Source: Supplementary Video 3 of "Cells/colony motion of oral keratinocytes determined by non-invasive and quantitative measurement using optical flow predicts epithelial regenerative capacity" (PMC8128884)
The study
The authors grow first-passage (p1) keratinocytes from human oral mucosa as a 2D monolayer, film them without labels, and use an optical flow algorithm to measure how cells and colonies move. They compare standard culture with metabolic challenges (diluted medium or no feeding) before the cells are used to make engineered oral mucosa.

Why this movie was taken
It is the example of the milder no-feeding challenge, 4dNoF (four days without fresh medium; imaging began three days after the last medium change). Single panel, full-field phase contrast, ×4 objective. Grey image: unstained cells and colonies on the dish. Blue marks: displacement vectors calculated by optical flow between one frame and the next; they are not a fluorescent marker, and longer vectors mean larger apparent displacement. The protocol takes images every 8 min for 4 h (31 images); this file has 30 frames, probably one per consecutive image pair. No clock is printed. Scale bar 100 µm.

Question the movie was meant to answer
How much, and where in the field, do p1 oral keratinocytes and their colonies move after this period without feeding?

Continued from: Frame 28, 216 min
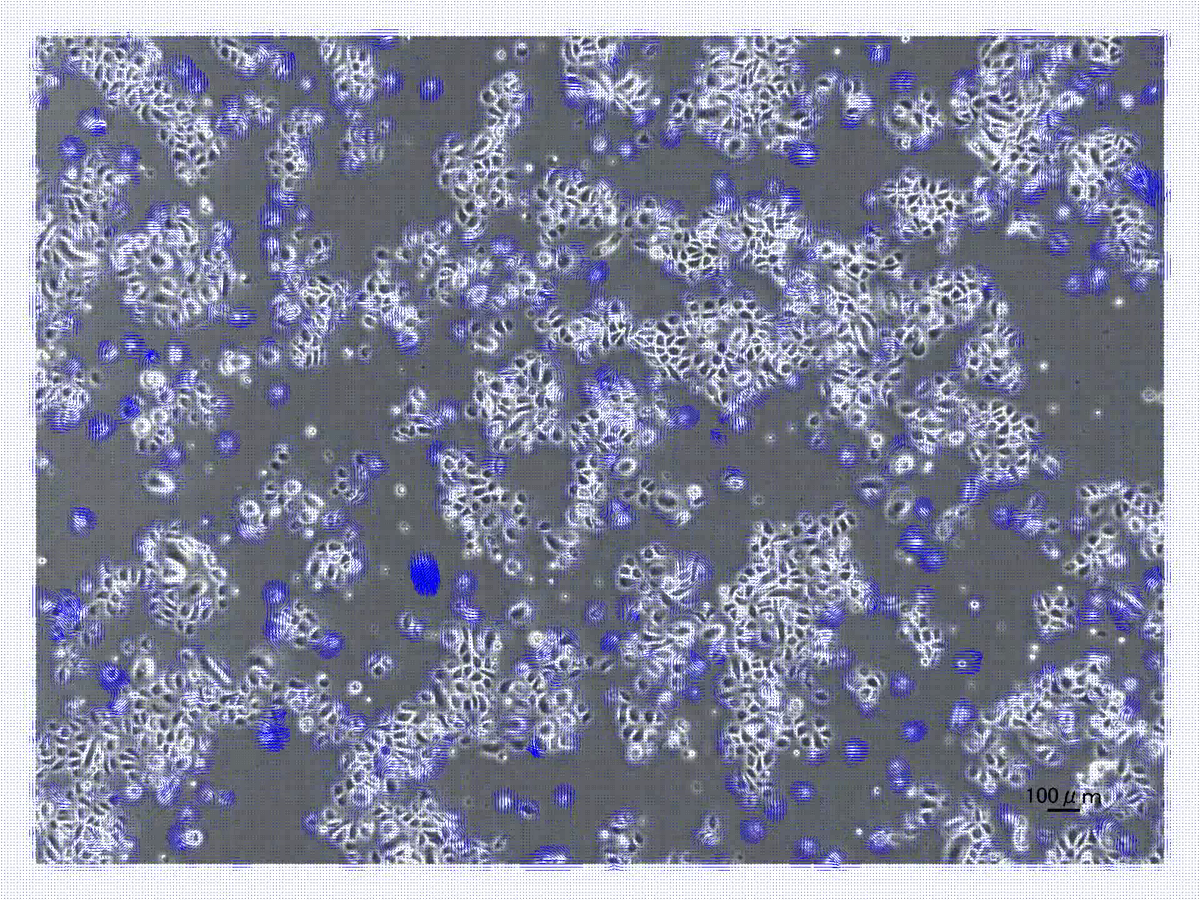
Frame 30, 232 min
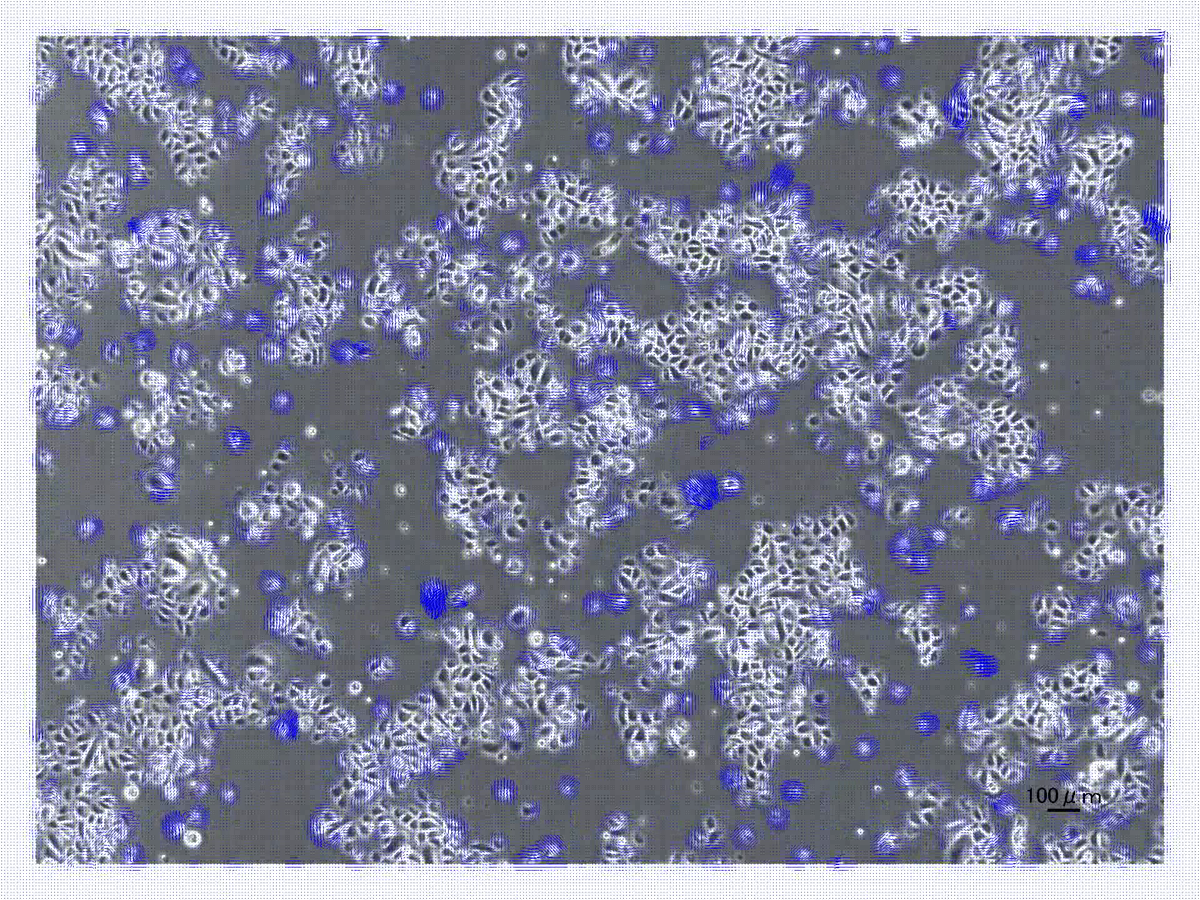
Pauses in this depleted medium can last, and cells resting on a colony can start again. The lone cell above the lower right-central colony stays within about 10 µm of where it stopped and its vectors remain short to 232 min, so the lapse in polarity I suggested holds for this cell. The long vectors now close by belong to another cell, beside the neighbouring cluster.

The cell that left the small left-hand colony advances roughly 85 µm, with its vectors weak at 224 min and long again at 232 min; it nears the larger colony's upper tip, beside another single cell, without clearly joining it. On the upper central colony, vectors lengthen again on a cell that had gathered at the margin as it shifts outward. Protrusion probably comes in bursts, though lapses in tracking could look similar.

Another cell slides some 90 µm along the margin of the right-edge colony and keeps long vectors, so contact alone does not stop every migrant; its adhesions may be too weak to hold it. It lies at the limit of the field, where the vectors are less trustworthy. Packed interiors still barely rearrange. Motility therefore persists across the four-hour recording, concentrated at free edges, but only a fed culture could show how much starvation changes it.

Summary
Human oral keratinocytes balance crawling, known from other work to depend on actin protrusion and integrin grip, against junctions that hold colonies together. After more than three days without fresh medium, the balance depended on location. At 0 min the longest vectors already lay on isolated cells, with weaker motion at many margins and least in packed interiors. From 32 to 64 min a cell left a small cluster and crossed bare substrate while its partners stayed; by 96 min it had slowed before joining anything. From 96 to 184 min cells peeled off margins, crossed gaps and reached other colonies, but one docked without flattening. Another swung round to touch a small colony at 184 min and was probably the cell that left the same spot by 192 min. To 232 min one lone cell stalled in the open while another slid along a margin, so contact is neither the only brake nor always an effective one. Interiors changed little between nearby frames, but several outlines were remodelled over four hours. No mass detachment or general arrest appeared.

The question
Partly answered. The cells and colonies remained motile throughout. Vector marking was about twice as dense on isolated cells as in packed interiors, with colony margins between, and this order held in every frame. Matching texture between consecutive frames gave the same average movement early, midway and late (about 7 µm per 8 min), so there was no decline. Single cells travelled 70 to over 200 µm by the scale bar in 16–32 min. The field as a whole did not drift, and round, phase-bright neighbours that stayed put argue against flow, although one such rounded cell did migrate. Vector length is not a reliable measure of a cell's speed, because some cells with long vectors hardly travelled. In the study's 7-day unfed movie, displacement by the same measure was less than half as large, so this milder challenge leaves much more motility; that culture also looks more crowded, which could contribute. No movie here is identified as a fed control, so the effect of missing feeds themselves is not shown. In other work, EGF is a main driver of oral keratinocyte motility (PMC10392064) and blocking glycolysis sharply reduces motion in epidermal keratinocyte colonies (PMC6904747), so cells still this motile probably retain some growth-factor signalling and fuel.

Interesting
1. Some lone cells moved at roughly 5–10 µm/min, against 0.7–0.9 µm/min for human epidermal keratinocytes on fibronectin-coated glass (PMC7067805). In an unmarked movie from the same study a spread cell with a broad lamella also moves at about 5 µm/min, so fast crawling is plausible, but an error in timing or scale would affect both movies. The displacement is convincing, the absolute speed less so. Test: faster imaging at higher magnification with a calibrated scale, with paxillin and actin labelling.

2. Meeting a colony had different outcomes: some cells slowed and joined, one docked but stayed rounded, one probably left within about 16 min and one slid on. Cells may differ in cadherin engagement or differentiation state. Moderately sure of the behaviour, unsure of the cause. Test: track cells with labelled E-cadherin, vary calcium or block E-cadherin, then stain for keratin 15 and involucrin.

3. Some colonies seemed to compact: one in the upper left was irregular at 128 min and disc-like by 232 min, and one below it became a rounder ring of small cells around large central ones. Contractility or junctional tension might pull the edges in, but arriving cells filling gaps could look similar. Low confidence. In epidermal keratinocytes, ROCK or myosin inhibition blocks EGF-induced colony dynamics without slowing cell motion within the colony (PMC6904747), so the two might be separable. Test: segment unmarked images with and without a myosin II inhibitor, in fed and unfed cultures.

